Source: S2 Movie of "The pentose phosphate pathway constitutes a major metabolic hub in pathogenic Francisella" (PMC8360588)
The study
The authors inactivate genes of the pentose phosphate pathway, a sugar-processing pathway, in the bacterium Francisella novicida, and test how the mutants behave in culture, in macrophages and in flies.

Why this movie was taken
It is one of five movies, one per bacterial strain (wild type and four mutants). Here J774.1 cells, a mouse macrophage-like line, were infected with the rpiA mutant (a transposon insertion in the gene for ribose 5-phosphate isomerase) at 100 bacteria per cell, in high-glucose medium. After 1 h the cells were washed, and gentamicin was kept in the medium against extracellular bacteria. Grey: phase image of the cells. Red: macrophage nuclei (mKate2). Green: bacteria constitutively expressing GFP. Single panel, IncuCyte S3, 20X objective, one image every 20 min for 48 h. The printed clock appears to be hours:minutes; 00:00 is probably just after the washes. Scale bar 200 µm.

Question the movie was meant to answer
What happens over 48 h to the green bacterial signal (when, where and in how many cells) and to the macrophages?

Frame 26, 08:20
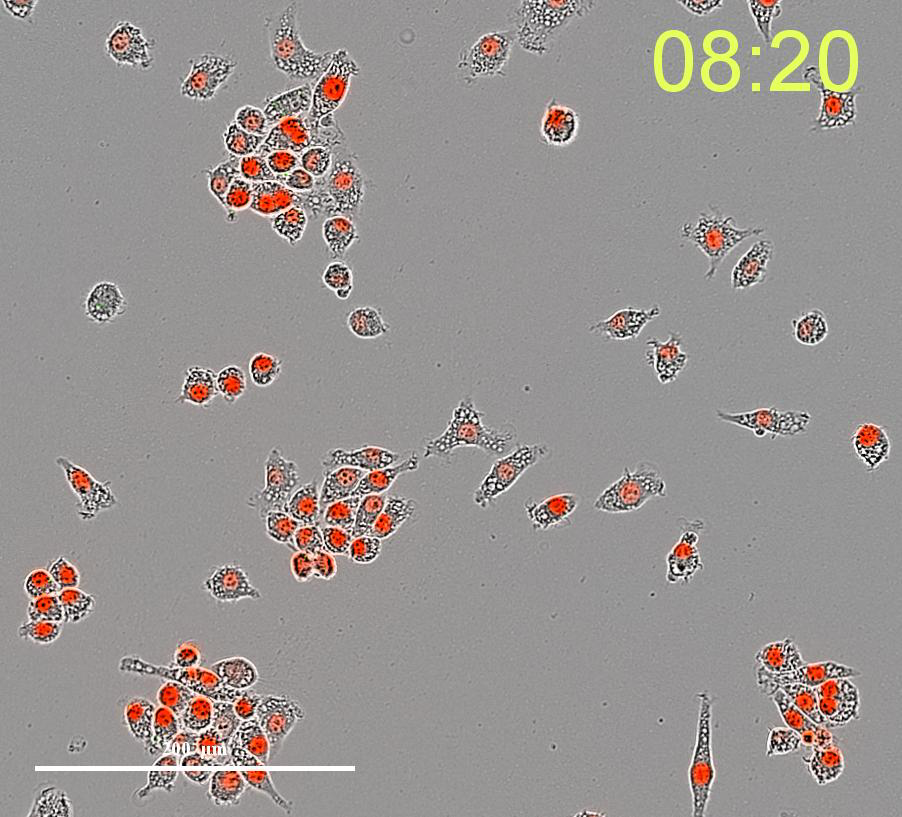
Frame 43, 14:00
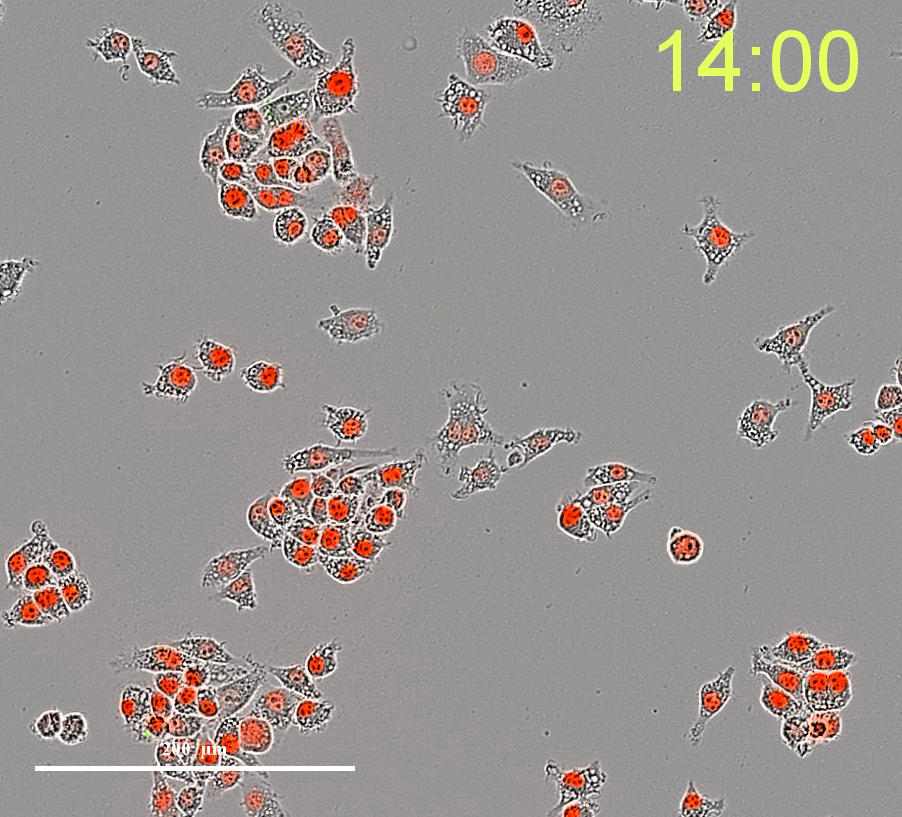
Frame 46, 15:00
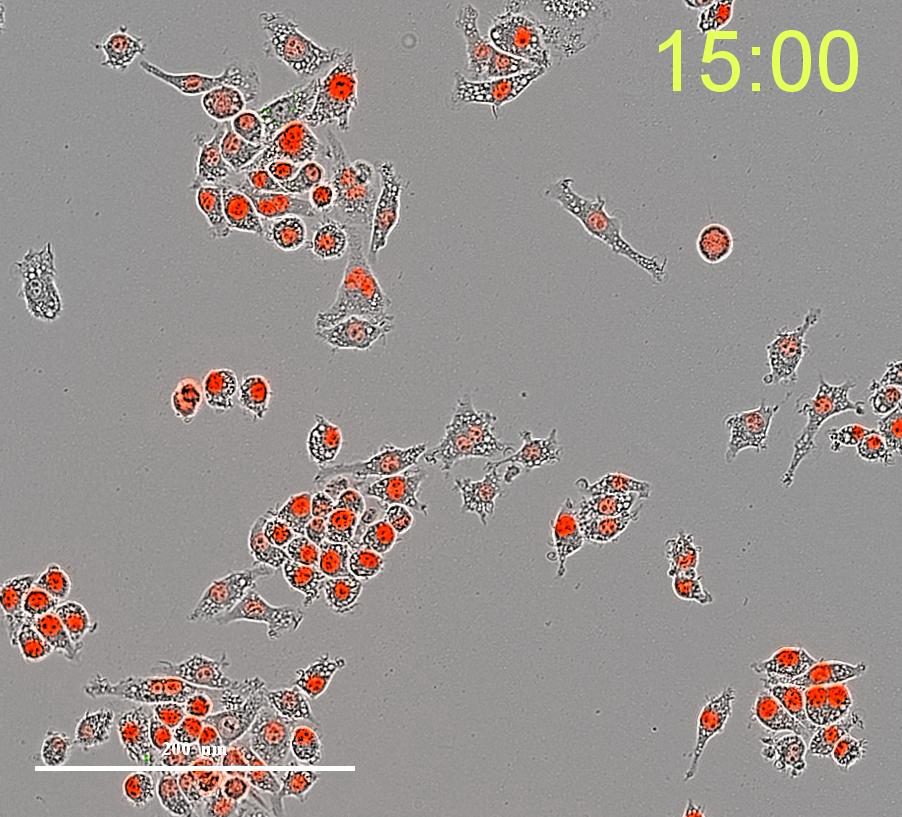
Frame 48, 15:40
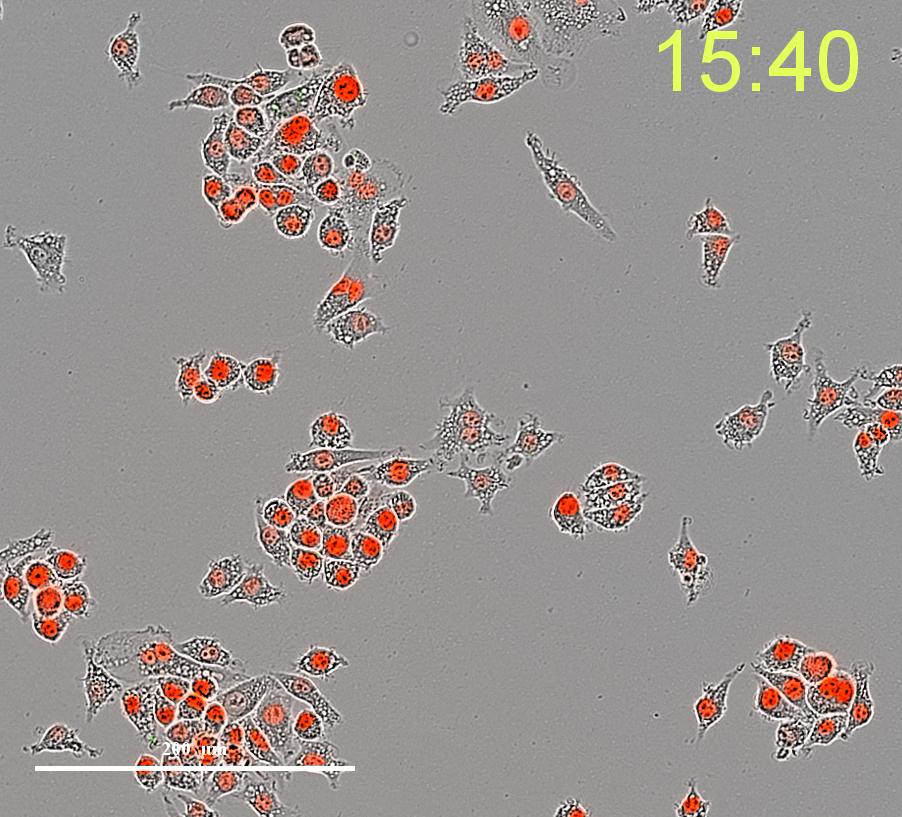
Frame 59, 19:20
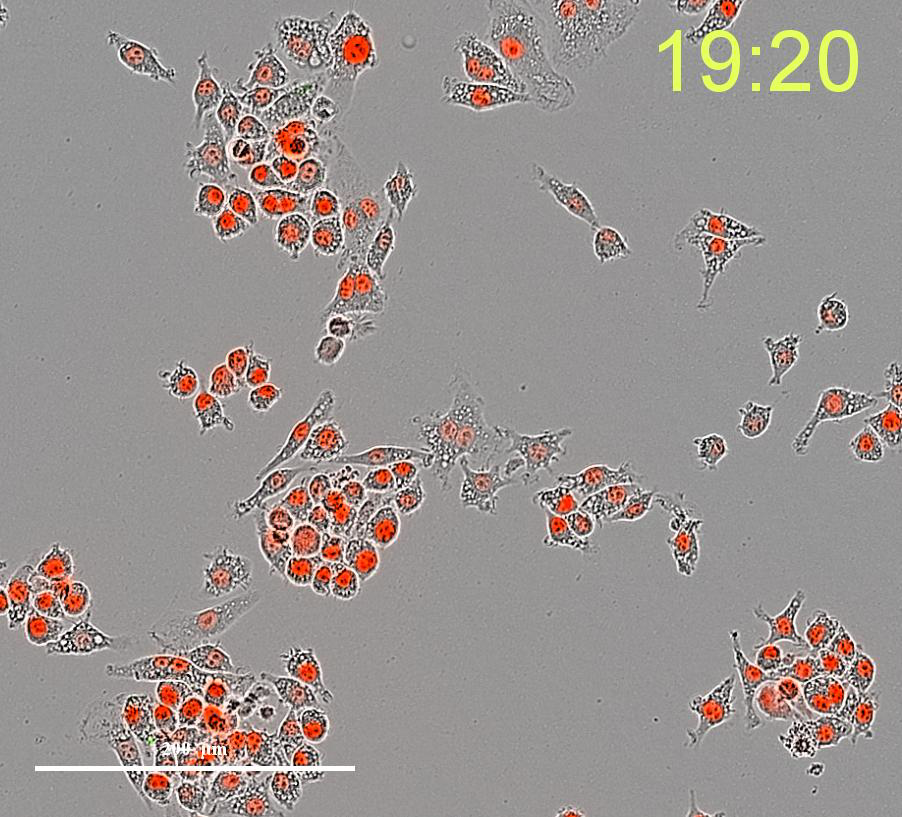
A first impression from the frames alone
The rpiA mutant stays quiet for about a day in one host, then fills it with GFP within hours. This host carries sparse specks from about 04:20 that stay flat for some 20 h. From about 34:00 its GFP climbs steeply, and the cell is filled by about 42:00. Growth that is merely slow should give a shallow continuous rise, so the delayed switch needs explaining. Late escape from a vacuole, exit from dormancy, a rescued supply of ribose 5-phosphate, a suppressor or revertant, or a newly permissive host could all do it. Continuous identity of the host through the crowded cluster is an inference from tracking.

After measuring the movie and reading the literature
Mutant bacteria idle in one macrophage, then surge
In one of two traced mouse macrophages, green bacteria lacking a sugar-pathway gene showed no measurable increase for about 20 hours and then filled the cell within about 8 hours, while in the other traced cell they brightened slowly and steadily.

What cannot be tested here comes first. Nothing in the movie shows whether the early specks were alive, where they lay in the cell, or whether late bacteria carried a new mutation. The claim is about one of two traced macrophages.

Francisella novicida without a working rpiA gene cannot interconvert two pentose phosphates. The first reader noticed a pale macrophage that held sparse green specks for about a day and then filled with bacteria. I followed it from 3.3 h to the end; its lack of the red nuclear marker makes it easy to recognise. The weakest link is at 32 h, when a vacuolated cell becomes a long spindle. Both have two unlabelled nuclei, so I take them as one cell.

The observation holds in this host, with a later start than first reported. After a small rise up to 12 h, the signal stays above the level in other cells in 56 of 60 frames to 32 h without increasing. From 34.3 to 42 h it doubles about every 1.3 h, until the cytoplasm is full. One steady exponential does not fit. The onset is blurred: the specks nearly vanish at 31-32 h, then gather in the cell tip, which exaggerates the first jump, and the first hours of the rise have a wide error. A hidden founder may have started some hours earlier.

The second host contradicts a general rule: it brightens steadily from about 22 h at 0.3 doublings per hour, then rounds up and loses its nucleus. None of the four other movies gives a traced quiet host that later surges. In one, rpe, a cluster turns green late and quickly; tktA never does; wild type and talA start at 8-12 h.

The cause is open. Low LAMP-1 overlap at 10 and 24 h makes late vacuole escape less likely. The mutant grows in rich broth but not in defined media, even with ribose, so relief of some nutritional block is my preferred reading, at about 35%. A bacterium from a neighbour or a suppressor remains possible. The host's change of shape just before the rise is one event.

The paper states that rpiA and rpe resume growth after about 30 h in a limited subset of cells, and plots it. Variation between hosts is known in Salmonella. What is left as new is one single-host trace: a new case of a known kind. Lag times from many hosts, sequencing of late bacteria and an escape marker would decide the cause.

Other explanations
1. New bacteria from a neighbour at about 32 h: about 20%. For: constant contact, near-floor signal at frames 95-98, known Francisella transfer between macrophages. Against: no green neighbour seen touching it then; the cell at its tip is dividing and not visibly green. One sub-threshold bacterium cannot be excluded.
2. Suppressor or altered clone: about 15%. For: fast growth after the switch. Against: a transposon insertion, and the paper reports resumption as a population result for both rpiA and rpe. Untested.
3. Late vacuole escape: about 10%. Against: low LAMP-1 overlap at 10-24 h, but a minority remains and this host was not stained.
4. Constant slow growth under the display floor: about 10%. Against: slope near 0, then 0.77. It does fit host 2 (0.30 doublings/h, interval 0.29-0.32, frames 70-118), so it is real elsewhere in this movie.
5. Focus, compaction or promoter change as the whole cause: about 5%; explains part of the jump at frames 99-102, not a filled cytoplasm.
6. Mistracked host, chiefly at frames 96-98: about 5%.

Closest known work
Nearest: PMC8360588 (source; opened): same mutant and movie, late resumption in few cells. Left as new: only the trace of one host, flat at 12-32 h and then fast, beside one slow host.
PMC13349091 (opened, passages): Salmonella tracked in single macrophages; replicates only in some; those hosts took up more glucose beforehand, and nutrients raise the replicating fraction. Differs: other bacterium, 16 h, not a Francisella pentose-phosphate mutant.
PMC4786427 (opened, passages): live transfer of Francisella between J774 cells; basis of rival 1 and a likely account of green neighbours at the end.
PMC10987565 (opened, passages): WT F. novicida in the same kind of cells and microscope, spread by merocytophagy; other question.
PMC10478088 and PMC8865412 (abstracts in search only): only some Listeria replicate in macrophages; dormant intracellular S. aureus can regrow.
Five searches returned no single-host delayed-growth trace for a Francisella pentose-phosphate mutant.

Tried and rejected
Noise: rejected by discs on other cells. Saturation making a false step: no saturated pixels during the rise until about 40 h. Linear display hiding one steady exponential: rejected by the log plot. Change of measuring region at frame 97: the larger box read near the floor at frames 97-98. Dying green neighbour at frame 97: it rounds, then appears as two daughters, not visibly green. Switch as a general rpiA rule: rejected, host 2 rises slowly. Link to host elongation: kept only as a lead, n=1.

